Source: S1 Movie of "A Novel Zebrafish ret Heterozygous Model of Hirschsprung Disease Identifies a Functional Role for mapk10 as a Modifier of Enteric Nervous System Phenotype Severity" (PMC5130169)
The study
The authors use zebrafish carrying a ret loss-of-function allele (hu2846) to study how the enteric nervous system (ENS) forms, combining live imaging, cell counts and gut motility recordings. ENS progenitors are enteric neural crest-derived cells (ENCCs), which enter the gut and colonise it from the head end towards the anal end.

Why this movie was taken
It is the wild-type (ret+/+) reference for comparison with ret heterozygotes. A living, lightly anaesthetised, PTU-treated embryo is mounted in agarose and filmed by confocal microscopy from 48 hpf. SAGFF234A (Gal4) drives UAS:GFP in ENCCs; the line also labels some other cells, including central nervous system lineages. Single panel, a Z-projection: colour codes depth, not different markers (bar at right, 0 µm black/blue through green, yellow and red to 92 µm grey/white). Depth coding was used to tell apart two streams of ENCCs. One frame every 374 s; printed clock (h:min) 00:00 to 08:24. Scale bar length and embryo orientation are not stated.

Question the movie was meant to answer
How are the GFP-labelled cells distributed along the gut over this period, and does that change, where and at what pace?

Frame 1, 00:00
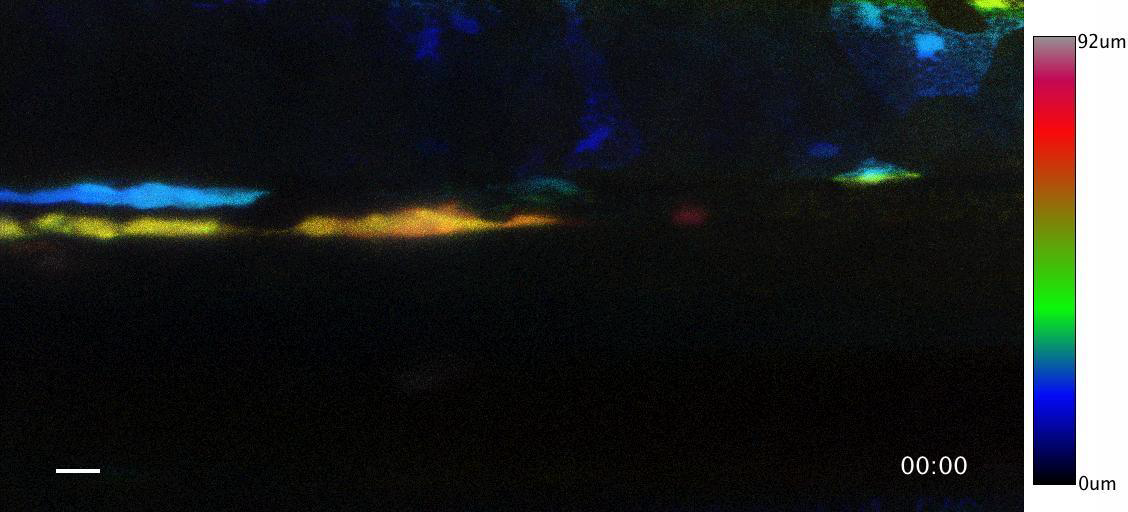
Enteric neural crest-derived cells (ENCCs) are partway through colonising the gut, advancing as two chains whose GFP reports SAGFF234A-driven expression. From other work in zebrafish, vagal crest cells enter the foregut and migrate tailward along its two sides, proliferating as they go, before forming enteric neurons. Gut mesenchyme supplies GDNF, which acts through the receptor Ret to support their survival, proliferation and migration. This wild-type embryo, with two working ret copies, sets the normal pace against which heterozygotes can be judged.

At 48 hpf, the chains lie side by side but at clearly different depths, roughly 25–30 µm and 55–65 µm, consistent with opposite sides of the gut tube. Both extend from the same end, presumably rostral, and the gut ahead is largely empty of labelled cells. The deeper chain leads: its elongated cells are joined by thin bridges and taper to a slender tip, well beyond the blunt-bodied, pointed front of the shallower one. Contact between neighbours suggests chain migration, but one frame cannot show movement. A faint cell beside the deep front, an isolated deeper spot ahead and a distant spindle-shaped cell are of uncertain identity; the line also labels non-ENCCs, including probably the superficial cells dorsal to the gut.

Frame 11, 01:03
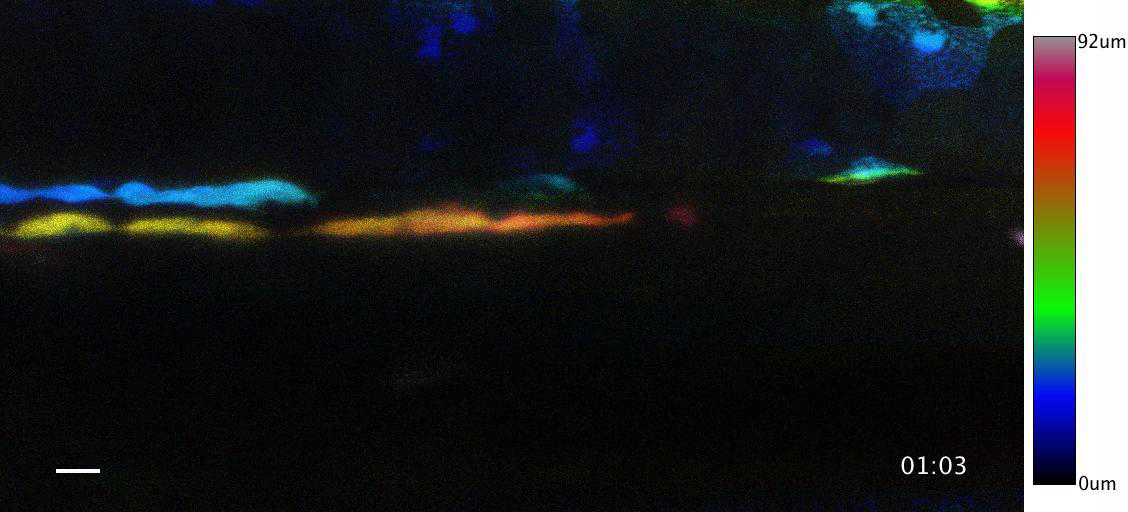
Both ENCC chains are advancing tailward along the gut at similar speeds. Each front gains a little over one scale-bar length in the hour, so the deeper chain keeps its lead. Tissue drift or gut lengthening alone is unlikely to explain this, because the faint cell, the isolated deep spot and the spindle-shaped cell stay nearly in place, and the deep tip closes on that spot.

In the shallower chain, the leading cell first extends a thin process, then its broad body fills forward, as expected of protrusion followed by body translocation. Behind it, neighbours pinch down to a narrow link, and no division is evident. In the deeper chain, followers move up faster than the rear of the leading group, shortening the gap while the group's front stretches ahead. This supports chain migration, probably driven by GDNF–Ret signalling and cell contacts, neither of which is visible here. A very deep labelled object appearing far ahead is of unknown identity.

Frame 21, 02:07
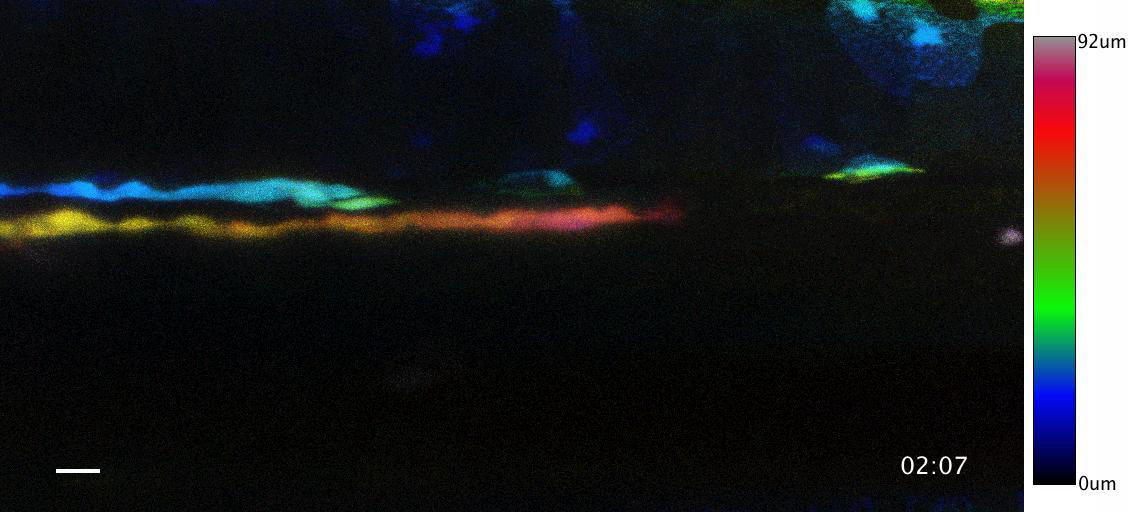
The shallower ENCC chain is now advancing faster, while the deeper one closes up behind a nearly stalled front. The shallower front gains almost two scale-bar lengths. A thin process first reaches ahead and slightly deeper, then fills with a slender cell body that leads the chain by clock 02:07. A cell from beneath the old leader may have overtaken it, or the leader may have moved its own body forward; the projection cannot separate these.

In the deeper chain, followers and the rear of the leading group stretch toward each other through a thin link until the gap closes. The front thickens and its signal shifts deeper, to roughly 75 µm, but its bright edge barely moves. A narrow process now joins it to the isolated spot, which lies slightly deeper and has itself shifted almost half a scale-bar length rostrally. The spot could be a pioneer ENCC, a detached tip or an unrelated deep cell; touching it does not settle which. The distance between fronts shrinks, so the similar speeds of the first hour did not persist. The pause probably lets followers restore contact; no division is evident.

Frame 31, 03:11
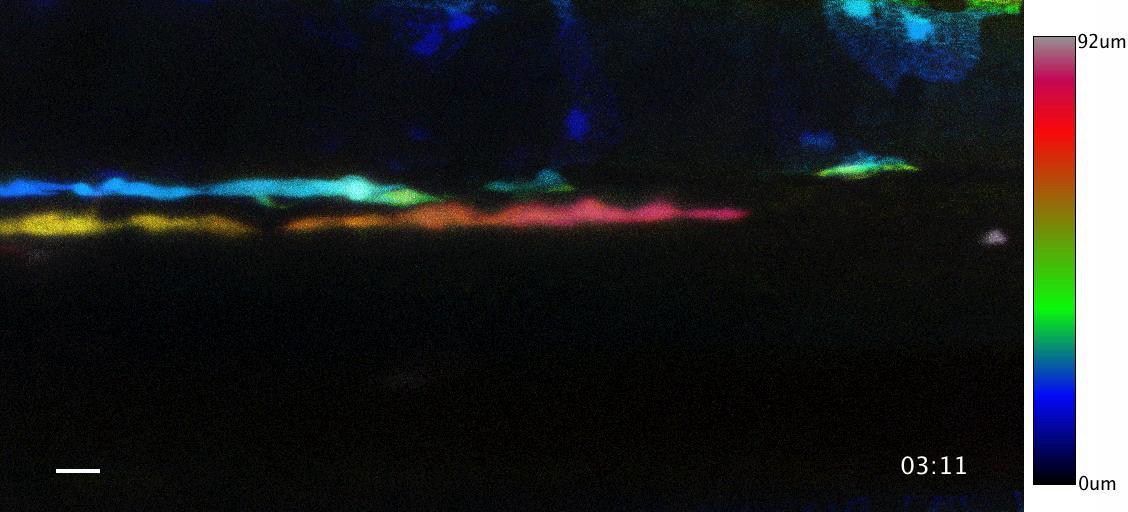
The deeper ENCC chain resumes its advance and widens its lead, so the pause was temporary. Its front gains about two and a half scale-bar lengths from its own bright edge, or under two if the spot it had reached already counted as its tip, against about one for the shallower front. The tip barely moves at first, then runs forward mainly between clock 02:26 and 02:58.

The slender new front forms at the site of the isolated spot: a process emerges on the spot's far side and a brighter body fills in behind it. A dim haze stays at the spot's place while the process extends. The spot may therefore be a separate cell that the leaders pass, or an ENCC that moved off from there; the projection cannot decide.

Behind that front group, the chain thins and then almost parts as the leaders pull ahead faster than the followers, so the restored contact did not last. ENCC chains probably stretch, break and rejoin repeatedly; a fine link could be too dim to see.

In the shallower chain, a follower draws level with the slender leader, which extends a process and moves its body ahead again. The faint cell between the fronts rounds up, then spreads again without travelling, so it is active but not colonising. No division is evident.

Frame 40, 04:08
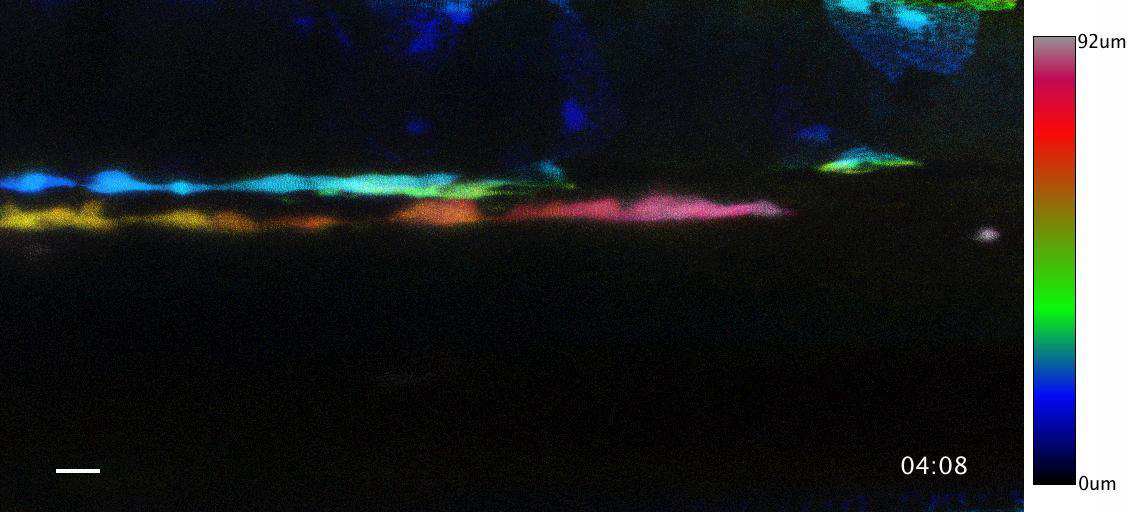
Both ENCC chains keep colonising tailward, and the shallower one narrows the deeper chain's lead again. Its front gains at least one and a half scale-bar lengths, against about one for the deeper tip. The shallower leader bunches up around clock 03:36–03:49, while a follower reaches alongside, then stretches forward until it meets or overlaps the stationary faint cell at similar depth. That blurs its exact front; the contact might guide the leader, but it could simply be passing.

In the deeper chain, followers nearly close the earlier gap, but new thin stretches open on either side of a cell or cluster that compacts and hardly advances. The group ahead moves its thick body tailward, leaving only a dim link. Breaks therefore shift along the chain, probably because neighbouring cells alternate between moving and pausing. The deep tip now lies near the 92 µm limit, so its advance could be underestimated. Rearward cells in the shallower chain shorten into beads joined by thin links, without clear division.

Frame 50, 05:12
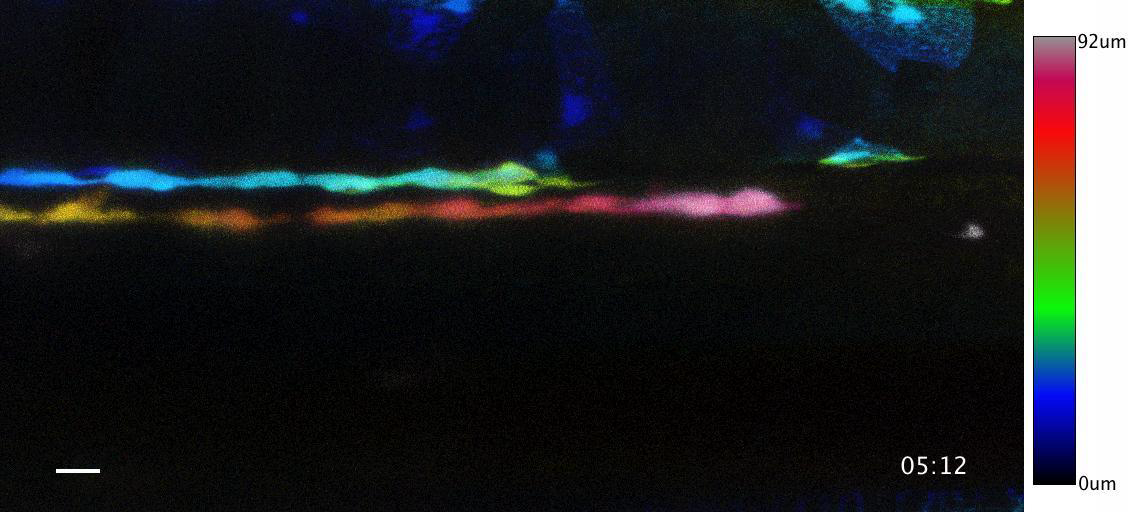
Both ENCC chains slow at their fronts this hour while cells behind catch up, so colonisation proceeds more by filling in than by claiming new gut. The deeper tip makes almost no net gain: a fine process reaches ahead around clock 04:40, is lost by 04:53, and a short one is back by 05:12. Meanwhile cell bodies fill the slender tip, leaving two thick bodies at a blunt front. Behind, the compact cluster that had hardly advanced moves about half a scale-bar length or more, and the thin stretches around it largely fill, while a weak link persists farther back.

The shallower front gains only about half a scale-bar length, its thin process passing the faint cell, which stays put; lasting guidance or attachment therefore looks unlikely. Two bodies now sit side by side behind that process. Two strands were already there at 04:08, so a follower drawing level is likelier than division. Followers resolve into linked beads. The pauses may reflect protrusions testing the path, but the cause is not visible.

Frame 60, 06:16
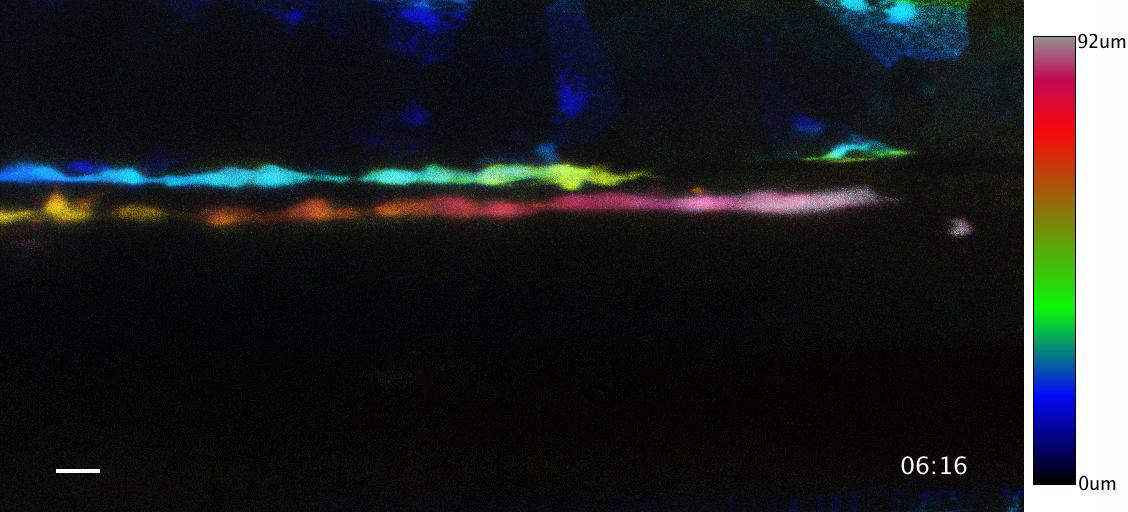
Both ENCC chains resume colonising bare gut, so the slowdown of the previous hour was temporary. The deeper front goes faster, gaining just over two scale-bar lengths against roughly one and a quarter for the shallower front, and its lead widens. Its blunt leaders first thicken a short process, then elongate and stream forward steadily from about clock 05:31, probably pulled by renewed protrusion and traction on the mesenchyme. By 06:16 a smaller body trails them across a narrow neck. It could be a follower, a stretched cell's rear or a daughter, but no division is visible.

The shallower leaders merge their paired strands into one thick body that moves past the faint cell, which again stays put, and then extends a new process. Behind them the chain thins to a fine link. Deeper followers close one weak link while another opens farther back, supporting alternating contact and separation. The distant deep object remains ahead, still unidentified.

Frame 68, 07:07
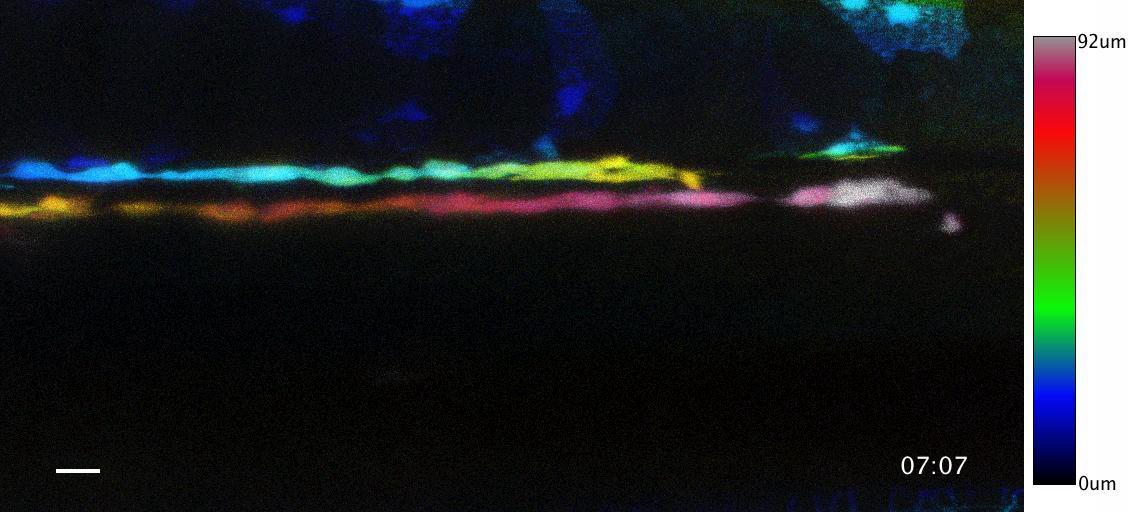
Both ENCC chains keep moving tailward, but the deeper leaders now pull away from their followers. That leading group advances about one scale-bar length as a unit, slower than in the previous hour, while its rear shortens into a rounded body. From about clock 06:41 the neck behind it thins, leaving a nearly dark gap by 07:07. The small trailing body stays with the chain behind and stretches only slightly forward, so it now looks like a follower rather than the leaders' rear. Unequal traction probably opened this break.

The shallower followers close their own weak link. Ahead of them, a small spot beside the deeper chain, at intermediate depth, enlarges almost in place and is joined by a faint process around 06:41; cell bodies then fill toward it. It may be the leader's process tip or a separate cell, so that front gained about two thirds of a scale-bar length, or just over one if the spot belongs to it. Contact between the chains is possible, but their depths still differ. The distant deep object continues to shift rostrally, by about a third of a length, while the spindle-shaped cell stays put. The object may be moving itself, or deep tissue may be shifting relative to superficial tissue, which would slightly hide the deeper chain's advance.

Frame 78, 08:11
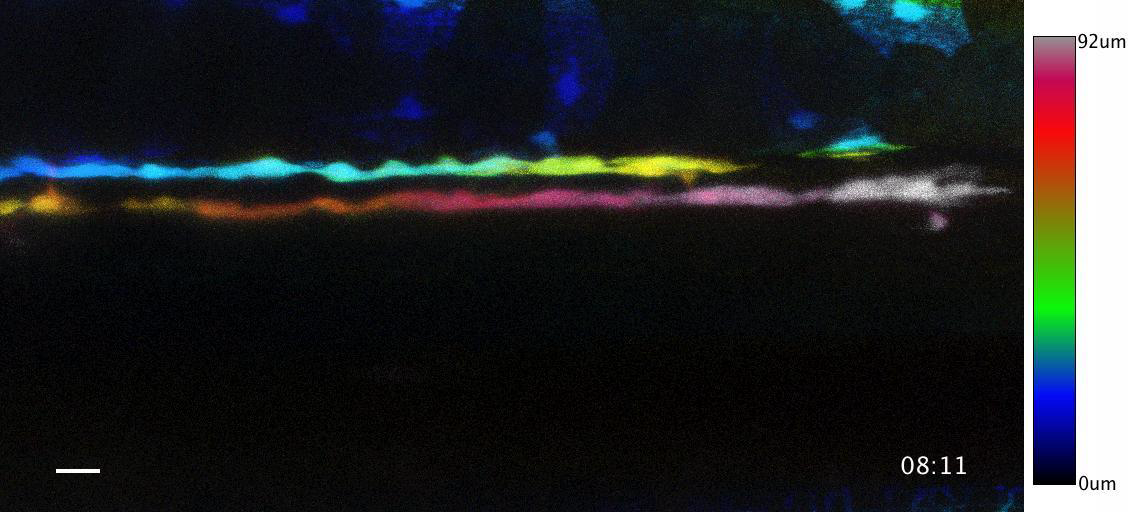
Both ENCC chains keep extending tailward, and the deeper chain repairs its break while renewing its advance. Its leaders gain little ground at first and their front forks into a blunt side process. By clock 07:39 a faint slender process reaches past the distant deep object, while the gap behind is still nearly dark, so renewed protrusion does not wait for visible contact. The dense bodies then move only about a quarter of a scale-bar length, but fainter cell material fills in behind the process, whose tip ends roughly one and a half lengths or more beyond the front at 07:07. Followers meanwhile stretch forward, and the leaders' rear draws out into a thin link, so contact returns by 08:11. The leaders' slow phase probably let followers catch up, as before.

The shallower front gains about one scale-bar length. Its sideways extension toward the deeper chain shrinks to a small spur as cell bodies fill beside it and a process grows straight ahead. That favours an exploratory branch over a separate cell, though the latter could have joined the chain. The deep object shifts rostrally again while the spindle-shaped cell hardly moves, so the whole field is not drifting. Farther back, one weak link persists in the deeper chain, and the cell behind it, which is not advancing, sends a process toward the shallower chain from about 07:58. No division is evident.

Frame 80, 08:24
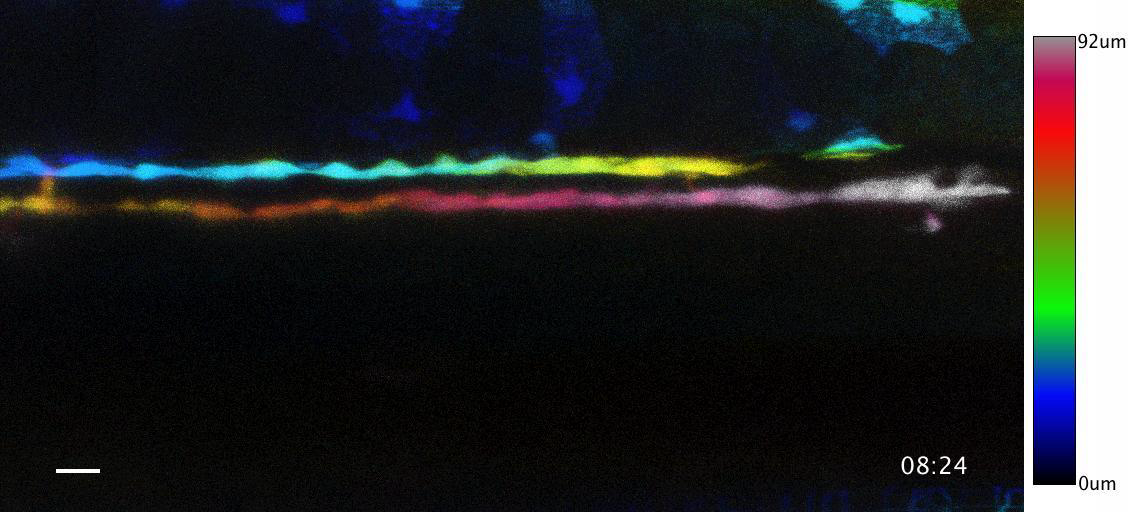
Both ENCC chains are still colonising at the end of the recording, though over these 13 minutes they mainly consolidate. The shallower front gains about a quarter of a scale-bar length as its leading body fills forward behind a thin process. The neck behind it fills as a follower moves up. Its side spur thins without travelling, further favouring an exploratory branch. The deeper tip barely moves; the side process beside it, faint at 08:11, becomes distinct, probably probing the mesenchyme, and the link to its followers persists. Farther back, the process from the deeper chain thickens into a column that overlaps the shallower chain in projection. It stays near 60 µm deep along its length, against about 22 µm for the shallower chain, so it probably passes at the deeper level without contact.

Over the whole movie, the shallower front gains about eleven scale-bar lengths and the deeper just over ten, or 1.2–1.3 per hour, in alternating pauses and surges. Wild-type ENCCs thus extend two nearly continuous, separate chains tailward. Proliferation probably supplies cells, but no division was resolved.

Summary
Enteric neural crest-derived cells (ENCCs) colonise this wild-type gut as two GFP-labelled chains at different depths, probably on opposite sides of the tube. Leaders send out fine processes and move their bodies after them, while followers stay linked by thin bridges. In other work, gut-derived GDNF acting through Ret supports this migration; neither is visible here.

The deeper chain starts well ahead at 00:00. Its front nearly stalls by 02:07 while followers close up, resumes past an isolated deep spot of uncertain identity, then slows again between 04:08 and 05:12. It surges from about 05:31, separates from its followers by 07:07 and regains a visible link by 08:11. The shallower leader advances more evenly, passing a labelled cell that stays in place.

By 08:24 both chains extend much farther tailward and are nearly continuous. Most cells behind the fronts keep moving too, so gaps shift and refill, but one cell well back in the deeper chain makes no tailward progress after about 05:12. Proliferation probably supplies cells, but no division was resolved.

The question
The movie answers this partly: clearly for front progress in the filmed stretch, not for absolute speed or cell number. At 00:00 ENCCs occupy the presumably rostral part; at 08:24 two narrow chains span most of it. The shallower front gains about eleven scale-bar lengths and the deeper just over ten, or 1.2–1.3 per hour. The deeper lead falls from about seven lengths to just under five at 05:12, then recovers to between five and a half and six. A deep object ahead of the chains shifts rostrally by about a quarter of a length per hour while a more superficial cell stays still; if it marks deep tissue, the deeper advance is slightly underestimated. Missing calibration, increasing depth along the path and one embryo limit comparison with heterozygotes. Arrival at the anal end is not identifiable.

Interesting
1. Leaders of the deeper chain separate and reconnect (02:07, 07:07, 08:24). Pausing might let followers restore contact; in mouse gut, solitary ENCCs move more slowly and less directionally than those in chains [PMC4101823]. Yet the leaders here extend a new process by 07:39, before the gap visibly closes. I am confident of the visible gaps, less so that contact broke, and unsure of cause. Membrane-labelled imaging would reveal fine bridges; laser ablation of followers would test whether leaders need them.

2. The deeper chain leads throughout, but its lead shrinks and partly recovers (00:00, 05:12, 08:24). The two streams may therefore be paced by local conditions rather than one shared clock. The change is clear; the explanation is a guess. Filming several embryos in known orientations would show whether one side consistently leads.

3. Well behind the front, the deeper-chain cell that no longer advances extends a process toward the shallower chain (05:12, 08:24). The late one overlaps that chain in projection but stays at the deeper level, so contact is unlikely. It might begin spread around the gut, or be a neurite or transient probe. I am fairly sure it exists, not of its purpose. Longer three-dimensional imaging with neuronal markers and single-cell photoconversion could distinguish these.

